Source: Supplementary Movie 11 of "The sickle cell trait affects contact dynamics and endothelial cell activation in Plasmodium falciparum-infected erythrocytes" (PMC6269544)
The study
The authors perfuse human red blood cells infected with the malaria parasite Plasmodium falciparum (strain FCR3, selected for binding to endothelium) over a confluent layer of human dermal microvascular endothelial cells in a flow chamber. They compare normal (HbAA) and sickle cell trait (HbAS) red cells, at the trophozoite and schizont stages of the parasite, and track single cells.

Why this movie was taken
It is a representative recording of an HbAS red cell infected with a trophozoite (about 26 h after invasion). Single-channel fluorescence, shown in grey: SYBR Green stains parasite DNA, so the bright spots mark parasites; the red cell outline and the endothelial layer are not stained. The focus is set on top of the endothelial layer and the parasite nucleus sits off-centre in its host cell, so spot brightness reports vertical position. Wall shear stress 0.03 Pa; the methods give 0.033 s between frames. No clock is printed. The white bar is the 20 µm scale bar.

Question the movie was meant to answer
How does an infected HbAS red cell at the trophozoite stage move over the endothelial layer in flow, and how do its speed and brightness behave over time?

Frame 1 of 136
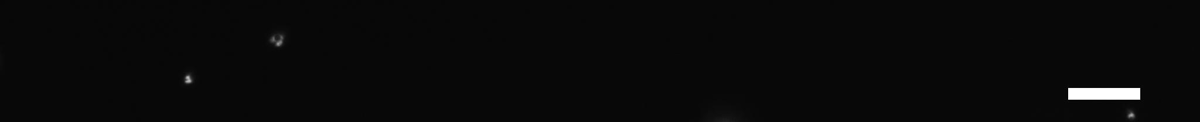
A red cell carrying a trophozoite is poised between being swept along by flow and being held by the vessel wall. About 26 h after invasion, the parasite has exported proteins into its host, including the adhesin PfEMP1, which is normally presented on knobs in the red cell membrane. From other work, PfEMP1 binds endothelial receptors such as CD36, abundant on dermal microvascular cells, and this lets infected cells avoid clearance by the spleen. In HbAS cells, knobs are often fewer, enlarged and irregular and PfEMP1 display is reduced, so adhesion is weaker. The movie tests how such a cell moves when shear pulls against these bonds: a cell that flips or rolls should carry its off-centre parasite alternately toward and away from the endothelium, making the SYBR Green signal rise and fall.

Mature red cells lack a nucleus, so each spot marks parasite DNA. Three compact spots, two upstream or downstream of one another and one far along the layer, probably mark parasites close to the endothelial surface; one is resolved into several small points. A faint, diffuse patch at the edge of the field probably lies out of focus, higher in the flow. One frame cannot show which cells are bound or moving.

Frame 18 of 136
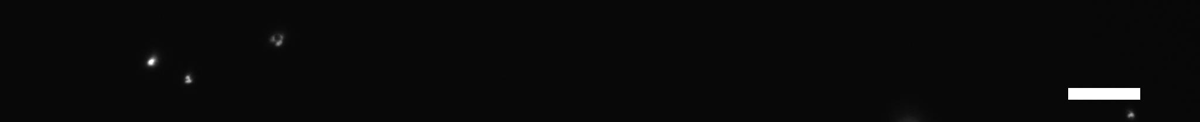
The infected red cell travels along the endothelium without arresting, and it probably turns over as it goes. It enters from upstream as a broad, dim SYBR Green signal, fades further, then within about three frames (0.1 s) sharpens into a compact spot that stays bright. The off-centre parasite has therefore come down into the focal plane at the endothelial surface. The spot advances at about 90 µm/s while dim but only about 65 µm/s once bright. That fits flipping or rolling: rotation carries the parasite forward over the top and backward relative to the cell's centre near the wall. The whole cell sinking into slower flow could do the same; repeated brightness cycles would favour rotation.

The three compact spots do not move, so their cells are probably firmly bound. The diffuse patch drifts downstream at roughly 90 µm/s, so it is probably only a little above the wall, rather than high in the flow as suggested earlier.

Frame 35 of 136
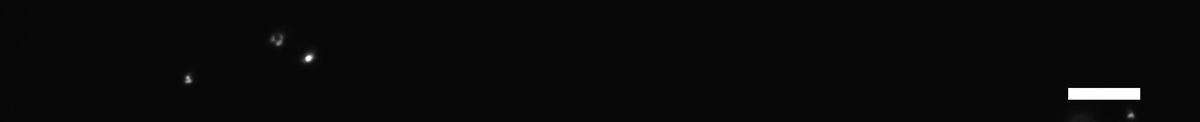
The infected red cell completes a second descent of its parasite onto the endothelial surface, which strengthens the case for flipping or rolling. The SYBR Green spot loses focus within about six frames, stays broad and dim for about 0.3 s, then is compact and bright again. Its speed follows the same cycle: about 67 µm/s as it starts to dim, 80–90 µm/s while the parasite is raised, and about 73 µm/s as it returns. Repeated sinking and lifting of the whole cell in steady flow is a less likely explanation.

The cell covers about 57 µm from one return to focus to the next, more than twice the perimeter of a red cell about 8 µm across. Its membrane must therefore slip over the endothelium rather than roll with full traction, so shear probably does most of the turning.

The cell threads between two stationary parasitized cells, its signal coming within about 7 µm of each and swinging about 3 µm sideways, away from the second and then back. At that distance the cell bodies probably touch or nearly so, and the bound cells divert it without capturing it, although uneven blur may exaggerate the swing.

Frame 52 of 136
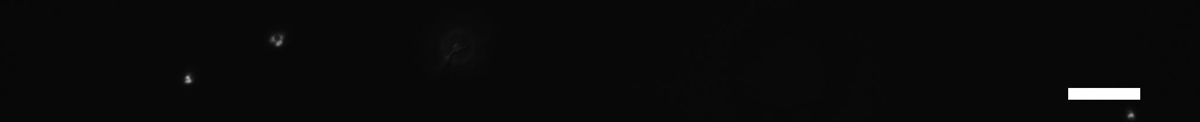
The infected red cell starts another turn, and its parasite's speed follows its height. While the SYBR Green spot is compact and saturated, close to the endothelium, it slows to about 45 µm/s for roughly 0.1 s. It then recovers steadily to about 70 µm/s just before losing focus, and reaches 80–90 and then about 105 µm/s as the signal spreads into a faint ring over roughly 0.3 s. That fits a flipping cell: the parasite lags the cell's centre near the wall, most of all if it is at the lower rim of an upright disc, and overtakes it on the way over the top.

The bright phase dips lower than the earlier one, so brief adhesive contacts may be adding drag, but the cell never stops and no jump marks a bond breaking. This fade also looks deeper and faster than the last, so the cell may be standing more upright or lifting partly off the layer; only a return to focus can separate flipping from detachment.

A defocused cell far downstream passes close to the third bound cell and leaves the field at about 110 µm/s, while the three stationary cells hold their positions against the same flow.

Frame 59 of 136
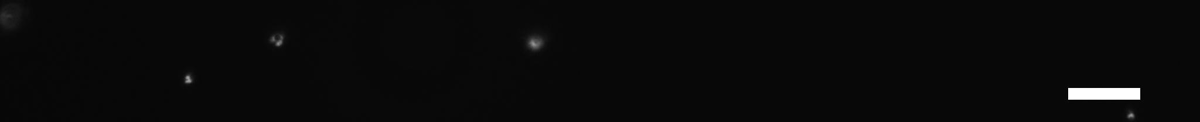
The infected red cell brings its parasite back down to the endothelium, so the deep fade was part of a turn and not a lasting detachment. Over about 0.23 s, the faint SYBR Green ring contracts into a bright, nearly compact spot. Its advance slows from about 108 µm/s while the parasite is high to 87 µm/s and then about 75 µm/s as it nears focus. This third descent with the same link between height and speed makes flipping the best explanation, although a brief hop cannot be excluded.

The cell slows without arresting, so its contacts are probably too few or short-lived to hold it. At 0.03 Pa, assuming water-like viscosity, fluid 2–4 µm above the wall should move at roughly 60–120 µm/s. The cell is therefore probably moving close to the local flow speed, with little adhesive drag.

The stationary cells stay bound, while another defocused parasitized cell enters from upstream.

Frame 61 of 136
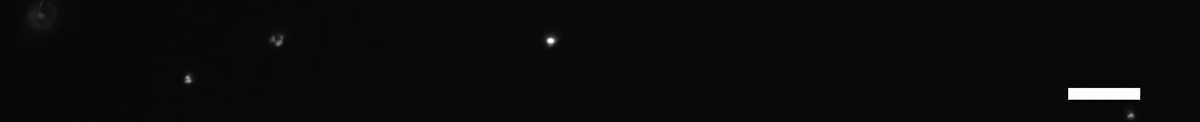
The infected red cell finishes this turn by bringing its parasite into the focal plane at the endothelial surface. The broad, notched SYBR Green signal collapses to a compact, intense spot within two frames (about 0.07 s), while its advance slows from the earlier 75 µm/s to roughly 55–65 µm/s. This is the slow, bright phase of the cycle again, as expected when the cell's rotation carries the parasite backward relative to its centre near the wall. The rapid drop fits a stiff, disc-like cell tipping over its rim, as in flipping, better than gradual sinking, though the unstained membrane hides its shape. The cell still does not arrest, so having its parasite-bearing side near the endothelium is not enough to hold it.

The defocused cell coming from upstream moves at about 120–130 µm/s, so its parasite probably lies higher, in faster fluid. The stationary cells remain bound.

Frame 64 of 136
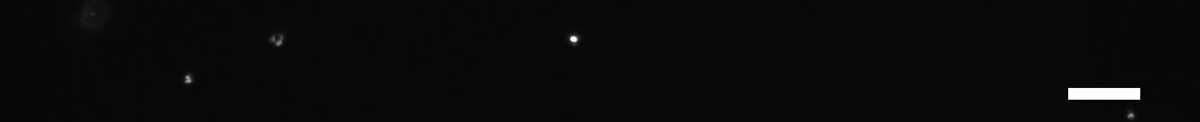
The infected red cell stays in the slow part of its turn, sliding its parasite along close to the endothelium. The SYBR Green spot remains compact and intense for these 0.1 s and advances about 2 µm in every frame, a nearly constant 60–65 µm/s. A bond that briefly held the cell should produce a pause and then a jump; none is visible, so shorter or weaker contacts, or simple hydrodynamic drag near the wall, are more likely. The saturated centre of the spot could hide small changes in height. This bright phase is also faster than the roughly 50 µm/s of the previous one, so contact with the layer probably varies from turn to turn.

The cell arriving from upstream moves at about 145 µm/s while its signal grows fainter. Its parasite is probably rising into faster fluid, by rotation or lift. The three stationary cells still resist the flow.

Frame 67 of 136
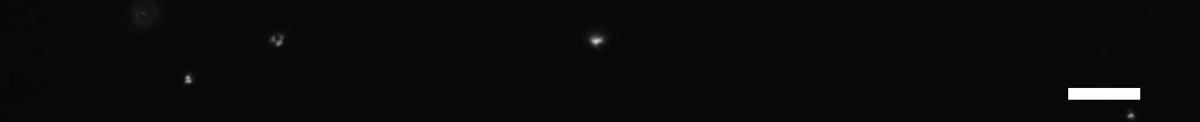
The infected red cell begins lifting its parasite off the endothelial surface again, opening another turn. The SYBR Green spot first stretches along the flow while its core stays intense, then within one frame (0.033 s) loses its saturated centre and spreads with a ragged edge. Its speed edges up from about 60 to 67 µm/s without a pause, so there is no sign of a bond breaking as the parasite leaves the surface. Flipping predicts this order: the parasite starts to rise first, then gains speed.

The parasite stayed in focus for only about 0.2 s, and roughly 0.85 s separates its last two returns to focus. A free, rigid disc at a shear rate near 30 per second should tumble in about 0.5–0.8 s, so shear alone could nearly account for the rhythm, with wall drag or weak contacts slowing it slightly.

The upstream cell keeps moving at about 140 µm/s, still out of focus, while the three bound cells hold.

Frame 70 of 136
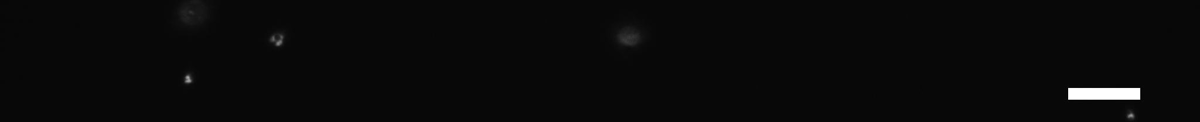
The infected red cell carries its parasite quickly up and away from the endothelium, into the raised part of its turn. In 0.1 s the compact SYBR Green spot spreads into a dim, mottled patch about 6 µm across. The parasite speeds up from about 67 µm/s to roughly 85–95 µm/s, without a pause beforehand. Rotation can account for this gain: one turn in about 0.85 s, with the parasite perhaps 3 µm off-centre, would add or subtract about 22 µm/s from the cell's own speed, so no sudden bond release is needed. The rapid rise also suits a flipping disc, which shear turns fastest as it stands across the flow.

The patch's centre also shifts about 1 µm sideways. The rotation axis may be slightly tilted, although uneven blur could mimic this.

The upstream cell, still defocused, travels at about 135 µm/s with no brightness cycle yet, and the three bound cells hold.

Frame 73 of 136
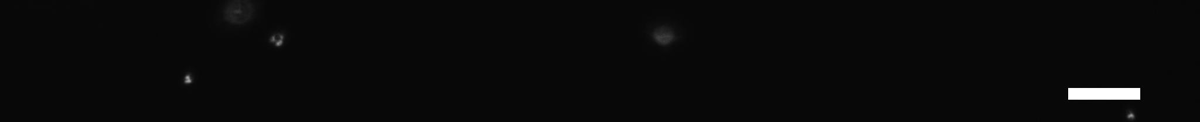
The infected red cell now carries its parasite through the raised, fast part of its turn, with the steep climb largely over. The parasite averages about 95 µm/s over this 0.1 s, without a pause or jump. The SYBR Green patch stays dim and broad, with little further loss of brightness, and only becomes rounder, from slightly elongated along the flow to about 5–6 µm in both directions. A parasite near the top of a rotation should behave this way, changing height little while moving forward fastest. Its speed swings about 17 µm/s either side of roughly 78 µm/s, close to the 22 µm/s estimated for rotation, so flipping still explains the cycle without bond release. The patch has not become the faint ring of the previous turn, so this parasite may yet rise further, or this turn may be shallower.

The sideways shift does not continue, which weakens the case for a tilted axis. The upstream cell, still out of focus, moves at about 130 µm/s, and the bound cells hold.

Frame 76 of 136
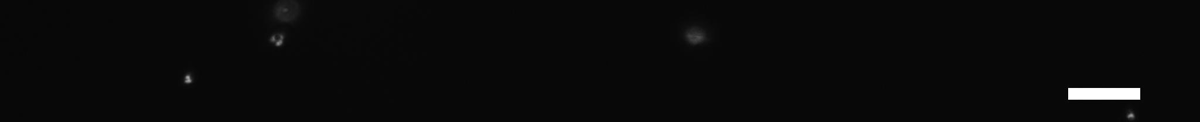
The infected red cell has probably carried its parasite just past the top of this turn and is starting to bring it back down. The parasite slows slightly, from about 95 µm/s to 85–90 µm/s, while its SYBR Green patch shrinks from about 5.5 to 5 µm and brightens a little. These changes are small, but loss of speed with recovery of focus is what rotation predicts as the parasite moves over onto the descending side. The signal never spread into the faint ring of the previous turn, so this parasite probably rose less far. Such variation could come from a changing tilt or from the cell's height above the layer; the unstained membrane cannot tell us which.

The upstream cell passes about 8 µm to the side of the stationary cell with several DNA points, at 130–135 µm/s and still as a ring. It has slowed from about 145 µm/s and its glow has strengthened since it faded shortly after entering, so it may be turning slowly above the layer, its parasite sinking a little without reaching the focal plane. It does not pause beside the bound cell, and the bound cells hold.

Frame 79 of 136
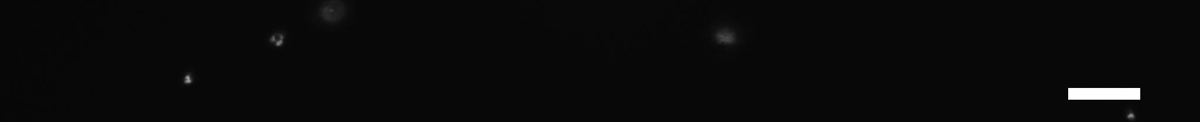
The infected red cell is still carrying its parasite in the raised part of the turn, and the descent proposed at the last step has barely progressed. The parasite advances at about 85 µm/s, close to its earlier 85–90 µm/s, and its SYBR Green patch stays broad and dim. The patch narrows only across the flow, to about 4 µm, while remaining about 5 µm long, so the passage over the top may be slower than I suggested.

The parasite has now been out of focus for about 0.4 s after a rise that took only about 0.1 s. A flipping disc could show this: shear turns it slowly while it lies nearly flat, here probably with the parasite on its upper side, and quickly while it stands upright. If the 0.85 s rhythm holds, focus should return around frame 87.

The upstream cell passes the multi-point bound cell at a steady 130 µm/s, still defocused, with no sign of capture. The three bound cells hold.

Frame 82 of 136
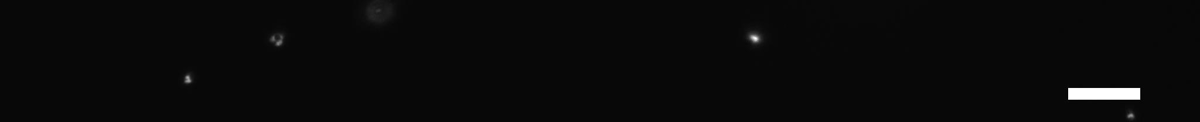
The infected red cell rapidly tips its parasite back down to the endothelial surface, completing a fourth descent. Within 0.1 s, the dim SYBR Green patch contracts from about 5 by 4 µm to a bright, slightly oblique spot under 3 µm long, most of the change coming in the last two steps. The parasite slows smoothly with it, from about 85 to 80 and then 73 µm/s, repeating the link between height and speed. A long raised phase followed by an abrupt drop is what shear should produce in a stiff flipping disc.

Focus returned about five frames earlier than I predicted, making this turn about 0.7 s instead of 0.85 s. That lies within the 0.5–0.8 s estimated for free tumbling, so this turn needs no adhesive slowing. Without a pause, capture by the endothelium is not evident.

The upstream cell moves at about 130–135 µm/s as its ring spreads slightly, so its parasite may be rising. The bound cells hold.

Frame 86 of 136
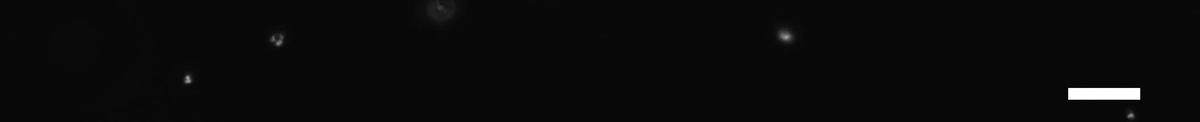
The infected red cell begins another turn almost as soon as it has brought its parasite to the endothelial surface. The SYBR Green spot is sharpest one frame after the last step, then dims and spreads into a mottled patch about 4 µm across. Meanwhile the parasite holds near 60 µm/s, then reaches about 70 µm/s as focus is lost. This repeats the earlier order, rise first and speed second. A parasite dipping below the focal plane would also blur, but should not gain speed.

The parasite stayed in focus for only about 0.1 s, half as long as last time, and successive losses of focus are about 0.6 s apart. With no pause, prolonged adhesion looks unlikely here. A flat disc should dwell equally on either face, so my picture of the parasite simply lying on the upper face may be wrong; it may sit nearer the rim and touch low only while the disc is upright.

The defocused cell continues at about 130 µm/s, and the bound cells hold.

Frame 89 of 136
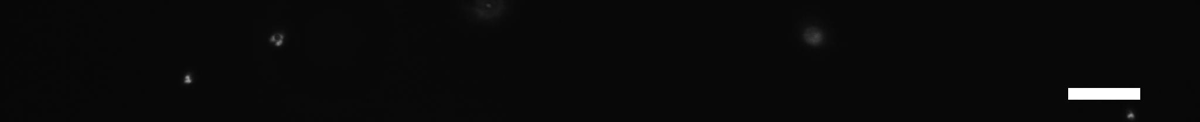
The infected red cell is lifting its parasite off the endothelial surface in the steep part of a new turn. Over 0.1 s the SYBR Green signal loses most of its peak brightness and spreads from about 3–3.5 µm to a dim, nearly round 5 µm patch, brightest at its downstream side for most of the rise. The parasite speeds up only modestly, from about 70 to 75–80 µm/s, with nearly equal steps, so no bond visibly lets go.

This gain is smaller than the 85–95 µm/s reached at the same stage of the last turn, although the loss of focus is similar. The parasite may still be short of the top, or weak contacts or a lower path may be slowing the whole cell; if only timing differs, its speed should climb next. The patch stays on course, giving no support to a tilted axis.

The defocused upstream cell dims and broadens as it quickens from about 130 to 138 µm/s, a second fade like the one soon after it entered. Its parasite is probably rising again, so this cell may be turning over too. The bound cells hold.

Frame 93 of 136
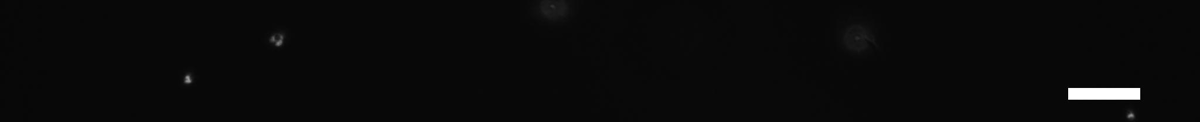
The infected red cell is carrying its parasite higher above the endothelium than in the last turn, and the parasite has entered the fast part of the cycle. The SYBR Green patch keeps dimming and widens from about 5 to 6.5 µm, becoming a faint ring with a central point. Most of the widening comes in the first two steps, so the climb is probably levelling off near the top.

Meanwhile the parasite speeds up from 75–80 to about 90 µm/s in nearly even steps. This supports a difference in timing over persistent drag from weak contacts, and no jump marks a bond breaking. It is still slower than the 105–108 µm/s of the earlier deep fade, so the cell may be travelling lower or the peak may lie ahead. Deep and shallow turns may reflect changes in the cell's tilt or clearance; a brief hop remains possible until focus returns.

The defocused cell is dimmest and fastest at about 138 µm/s, then brightens slightly as it slows. Its two fades are about 0.85 s apart, close to the first cell's rhythm, so it is probably also flipping, but high enough that its parasite never reaches focus. The three bound cells hold.

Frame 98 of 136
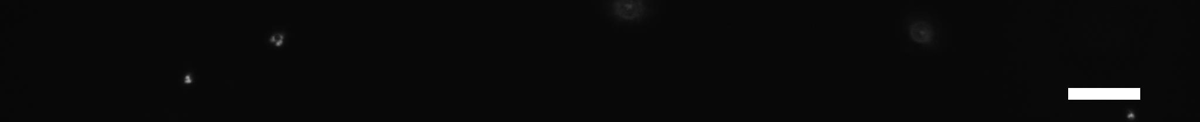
The infected red cell has carried its parasite over the highest, fastest part of this turn and is starting to bring it down. The faint SYBR Green ring widens to roughly 8–9 µm during the first two frames, then tightens to about 6 µm and regains brightness. So the climb had not levelled off as I suggested; the peak lay ahead. The parasite averages about 108 µm/s without a pause, matching the earlier deep fade and weakening the idea of a lower path or persistent drag. Refocusing also argues against a lasting lift-off, though a brief hop remains possible.

Deep and shallow fades have now alternated: shallow, deep, shallow, deep. Possibly the disc stands on alternate edges, lifting the parasite far when it is uppermost and less when lowermost; one full turn would then span two brightness cycles.

The patch shifts about 1 µm sideways, reviving a tilted axis, though uneven blur could contribute. The defocused cell continues at about 130 µm/s, and the bound cells hold.

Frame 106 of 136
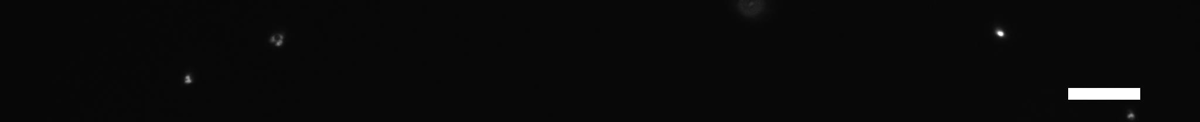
The infected red cell tips its parasite back down to the endothelial surface, completing a fifth descent and showing that the deep fade was not a lasting detachment. In about 0.26 s the SYBR Green ring contracts, first slowly to a mottled patch, then abruptly to a compact, intense spot. The parasite slows smoothly as it sinks, from about 90–95 to 80 and then roughly 67 µm/s, without the pause that a firm bond would cause.

Focus has returned after about 0.7 s, as in the last cycle, despite the deeper fade, which fits steady shear-driven flipping better than an occasional hop. My suggestion that one turn spans two brightness cycles now looks unlikely, because a 1.4 s turn would be about twice the free tumbling time.

The spot sharpens first toward one side and is again oblique, so the rotation axis may be slightly tilted. The defocused cell continues at about 130 µm/s, and the bound cells hold.

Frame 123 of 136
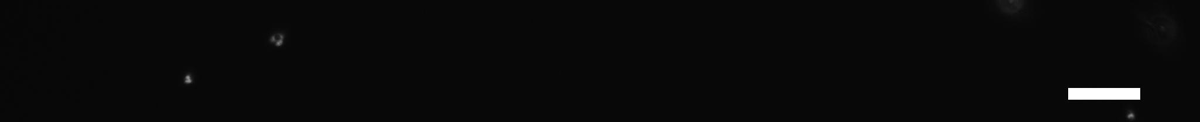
The infected red cell carries its parasite from the slow, low phase of the turn into another high, fast one. The SYBR Green spot peaks in intensity near the endothelium while the parasite moves at only about 53 µm/s, slower than in the last two low phases. It then speeds up without a pause to about 62, 76–80, 93 and finally 113 µm/s, as the signal spreads into a very faint ring 8–10 µm wide. Flipping still explains this linked change, with brief extra drag near the wall possible but no visible arrest or bond rupture.

This deep fade follows another deep one, so the proposed shallow–deep alternation was not a lasting rule. The interval between losses of focus has also lengthened from about 0.6 to 0.9 s, so the cell's tilt, clearance or contact probably varies between turns. Lift-off remains possible until focus returns, and the cell may leave the field first.

The defocused cell fades a third time, quickening to about 137 µm/s, then brightens as it slows to about 122 µm/s. Its fades recur every 0.8–0.85 s, so it is probably flipping in faster fluid above the layer, although part of it now lies outside the field. The bound cells hold.

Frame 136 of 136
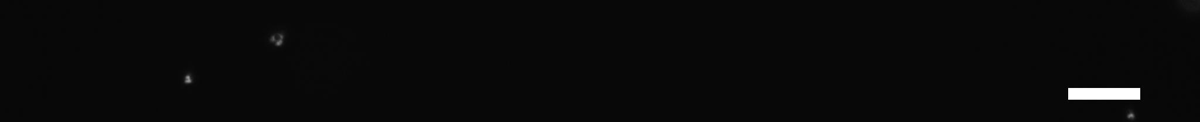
The infected red cell starts bringing its parasite down from the latest deep fade, then is carried out of the field, still moving. In two frames (about 0.07 s) the very faint SYBR Green ring tightens from roughly 10 to 6 µm and brightens, while the parasite slows from about 113 to 90 µm/s. This fits the descending side of another turn and argues against lasting lift-off, but the cell leaves before full refocus, so a brief hop remains possible.

Over its whole passage this cell never arrests: its parasite swings between about 45 and 113 µm/s, slow and bright when low, fast and dim when high. Shear-driven flipping with weak or brief contacts is the best explanation, and reduced PfEMP1 display in HbAS cells could contribute; one cell without an HbAA comparison cannot prove it.

The defocused cell slows slightly to about 110–115 µm/s as it leaves sideways, its visible edge a little brighter, as in its earlier low phases. The bound cells hold throughout, moving less than about 0.1 µm, so flow alone does not prevent adhesion.

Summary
Shear pushes an infected red cell along the vessel wall and turns it, while parasite adhesins in its membrane can bind the endothelium; the balance decides whether it flips, rolls or stops. Here the parasite, tracked by SYBR Green, entered within the first 0.1 s, high and out of focus, and came down to the endothelial surface at about 0.35 s. It repeated this descent at about 1.1, 2.0, 2.7 and 3.4 s, slowing to roughly 45–67 µm/s near the wall and reaching about 85–113 µm/s when raised. At about 1 s two bound cells diverted it about 3 µm sideways without capturing it. By about 3.7 s it was rising again, and after beginning another descent it left the field at about 4.2 s, never having arrested. Speed linked to height in this way is best explained by shear-driven flipping with membrane slip and weak or brief contacts. Three other parasitized cells stayed fixed to within about 0.1 µm. A defocused one crossed from about 2 s at mostly 125–140 µm/s, dimming and quickening every 0.8–0.85 s without reaching focus, so it was probably flipping higher above the layer.

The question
The HbAS trophozoite-stage cell moves continuously, most likely by flipping. Its speed and brightness oscillate in opposite phase: bright and slow with the parasite near the endothelium (frames 61, 82, 106), dim and fast with it raised (frames 76, 98, 123). Mean speed is about 81 µm/s; focus returns every 0.7–0.9 s and is lost every 0.6–0.9 s, with variable fade depth. The movie answers clearly that both quantities cycle together and that the cell never arrests. It only partly answers how the cell moves: its outline is unstained, so flipping, rolling and brief hops are inferred, and the last cycle is incomplete. The study's phase-contrast HbAA trophozoite does flip as a disc, standing on edge briefly between longer flat phases. Its fluorescent HbAA trophozoite cycles similarly, but more slowly, at about 65 µm/s with swings of 50–80 µm/s. One cell of each type cannot show an effect of sickle trait.

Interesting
First, the cell covers about 57–67 µm per cycle, more than twice a red cell's perimeter, so its membrane must slip over the endothelium. Trophozoite-infected cells flipping while bound to CD36-bearing cells have been measured at under 1 µm/s even at higher shear (PMC7066226), so this cell is probably barely held. I am fairly confident of this if one cycle is one turn. Staining the membrane and blocking CD36 would show how much adhesion brakes it.

Second, fade depth, time in focus (0.13–0.4 s) and the slowest speed vary between cycles without a lasting pattern. The disc's tilt or clearance may change, bonds may form briefly, or uneven endothelium may disturb it. I have low confidence; side-view or fast volumetric imaging, with inert discs as controls, could test this.

Third, three parasitized cells hold firm where others pass without stopping, so adhesion differs between cells. They may differ in PfEMP1 display, knobs or parasite age, or rest on receptor-rich patches. One shows several DNA points around a dark centre, but its total SYBR Green signal is no greater than the moving cell's, so a later stage with many nuclei is not favoured, though bleaching could hide one. The difference is clear, its cause unknown. Staining PfEMP1, receptors and parasite stage, then stepping up shear, would test bond strength and cause.

